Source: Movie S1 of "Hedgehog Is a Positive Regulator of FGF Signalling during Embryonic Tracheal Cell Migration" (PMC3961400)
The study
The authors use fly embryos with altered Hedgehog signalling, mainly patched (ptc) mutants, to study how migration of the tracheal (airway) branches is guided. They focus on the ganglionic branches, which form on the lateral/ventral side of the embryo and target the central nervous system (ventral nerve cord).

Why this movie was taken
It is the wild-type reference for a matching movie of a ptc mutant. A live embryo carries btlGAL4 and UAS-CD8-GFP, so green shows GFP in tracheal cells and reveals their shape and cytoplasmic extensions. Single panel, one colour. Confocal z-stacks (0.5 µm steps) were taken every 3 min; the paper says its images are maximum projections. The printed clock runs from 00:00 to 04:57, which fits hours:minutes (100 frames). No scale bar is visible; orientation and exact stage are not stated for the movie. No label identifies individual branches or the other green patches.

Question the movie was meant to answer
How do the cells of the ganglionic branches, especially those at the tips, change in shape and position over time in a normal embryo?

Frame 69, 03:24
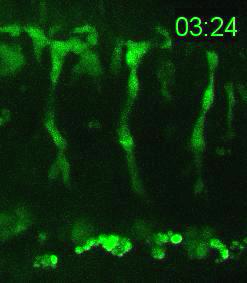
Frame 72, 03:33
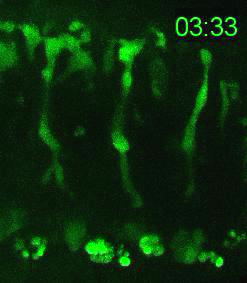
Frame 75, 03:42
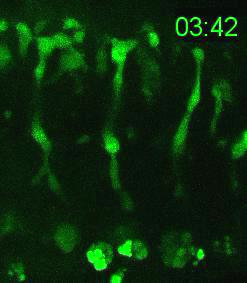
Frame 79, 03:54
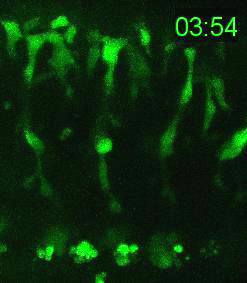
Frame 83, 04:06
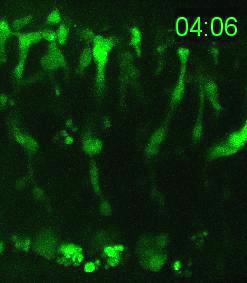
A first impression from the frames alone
Ventral tracheal bodies crowd together along the body axis while their dorsal bases do not, as if the branches were carried by a shortening nerve cord. My notes called the late axial movement 'drift', but it is not uniform. By eye, the spacing between the central and rightmost lateral bodies falls by roughly a quarter from about 03:33 to 04:57. Their dorsal stalk tops stay equally spaced or move slightly apart. The ventral patches also crowd. The rightmost stalk tilts progressively, and the next branch on that side sweeps in ventrally faster than its dorsal parts. Rolling around the long axis would not change axial spacing ventrally only. Established knowledge: the embryonic nerve cord later condenses along its length. Inference: the ganglionic branches are already mechanically coupled to it, so part of their late shape comes from being dragged rather than crawling. If so, a ptc defect in the nerve cord could alter branch shape without altering guidance. Yaw, depth change or projection of a curved surface could mimic part of this.

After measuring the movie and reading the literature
Airway branch ends crowd together, their bases spread
In one normal fly embryo, the lower parts of three neighbouring airway branches heading for the nerve cord drew together along the body while their upper ends spread slightly, alongside crowding of glowing patches at the ventral midline, which fits the known shortening of the nerve cord but does not show that the cord pulls the branches.

The tests that would show the nerve cord pulling the branches, a cord marker, a block of condensation and a cut tip, cannot be run on these files. The two weaker tests available gave no support. So the movement is confirmed, and its cause is inferred.

What is seen is simple. In one wild-type embryo, 2 of 2 neighbouring branch pairs close up at their lateral bodies while their upper ends widen: bodies -10 and -16%, tops +4 and +5% between frames 61 and 82. For the central and right branches the later window gives tops +18%, bodies -25% and tips -19%, and moving the tracking guides changes little. Over two segments the tips close by 26% and the ventral patches by 28%. Drift is common to all levels, rolling leaves axial spacing alone, and turning should not widen one level while narrowing another. Projection of a curved body may still alter the size.

The shape is a fan. Relative to its top, the left body shifts backward by 7 px, the central one forward by 4 and the right one forward by 19; anterior is left. The paper's stage-16 ventral stainings show the same fan as an endpoint, without comment.

Nerve-cord condensation is the likely source. It starts at stage 15, and its first three hours run from tail to head. The patches are probably midline glia, from the known expression of the btl driver, but no neural marker was imaged.

Several measurements go against close mechanical coupling. Only the right tip keeps registry with its patch; in the central column the patch moves 84 px while tip, body and top all move about 70, though that patch is contaminated late. Onset order is mixed, and small tip movements do not follow the patches. In the ptc movie, midline marks crowd weakly, the one tip pair does not crowd, and the branch nearest the midline leans less than a short one far from it. Shear of surrounding tissue, or active steering, would explain these at least as well.

The source paper does not report or measure this in the passages read. Known work covers the condensation, larval trachea and nerves as links between body wall and CNS, and tracheal trunks moving with epidermis. What remains new is a measured difference between upper and lower branch spacing in three branches of one embryo: a modest, mostly expected finding, and no ground for reinterpreting the ptc defect.

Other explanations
1. Shear of ventrolateral tissue (nerves, matrix, muscle, glia) around the branches, without direct attachment: the leading mechanism, about 35-40%. For: the short ptc branch leans more than the long one. Untested: no marker for these tissues.

2. Active anterior or convergent steering of tip cells along nerves: about 25%. For: column B and A tips do not hold registry with patches. Against: whole lateral bodies shift with tips in C, and the fan is graded across 3 branches.

3. Yaw, depth change or projection of a curved surface: about 10% as the whole cause. Roll leaves axial spacing unchanged; yaw or scale change should move both levels in the same sense, but tops widen as bodies narrow in 2 of 2 pairs. May alter the size; no z-stacks.

4. Stage drift: present (60-90 px left over frames 70-98) but common to all levels, so it cancels in spacing.

5. Tracking error: rejected for tops and bodies by guide jitter; tips and patches are less certain.

6. Dorsal stretching alone: could explain wider tops, not the ventral decrease.

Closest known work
Nearest: PMC10390342 (opened by keyword): cord condensation from stage 15, first phase about 3 h, tail to head. Same expected timing and direction. The passages returned do not treat trachea. What is left as new: a measured dorsal-versus-ventral difference in ganglionic-branch spacing, in 3 branches of 1 embryo.

PMC3223219 (opened): larval peripheral nerves and trachea are called the only physical connections between body wall and CNS. Same idea of linkage; differs in stage, and btl-GAL4 rescue failed, ruling out trachea for that phenotype.

PMC13260368 (opened): dorsal trunks move with epidermis through a shared matrix during dorsal closure. Same kind of event, different branch and partner.

PMC9905486 (opened): condensation described as bidirectional and oscillatory, no tracheal passage returned. PMC10390342 did not see oscillation in the first phase.

Olofsson & Page 2005 and Karkali 2022 were seen only as citations. Ten searches of open-access titles and abstracts found no paper measuring ganglionic-branch spacing during condensation; older or closed papers could.

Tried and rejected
- Detrended motion correlation of tips with patches: no coupling seen; tip-tip and tip-top correlations were as large or larger.
- Onset order as proof that the cord leads: not clean.
- Patch registry as proof: holds in 1 of 3 columns; in column B the top follows the patch about as well as the tip does.
- P2-P3 as the main patch measure: dropped for a jump at frames 88-92. P3-P4 alone falls only 13%.
- ptc attached versus unattached branch: first pass about equal lean; jittered repeat +0.8 versus +5.1 px, against direct pulling. The two passes differ for the long branch, so it is noisy.
- Far-right thick branch: threshold edges jumped between structures.
- Repeated frames: none evident in frame differences.

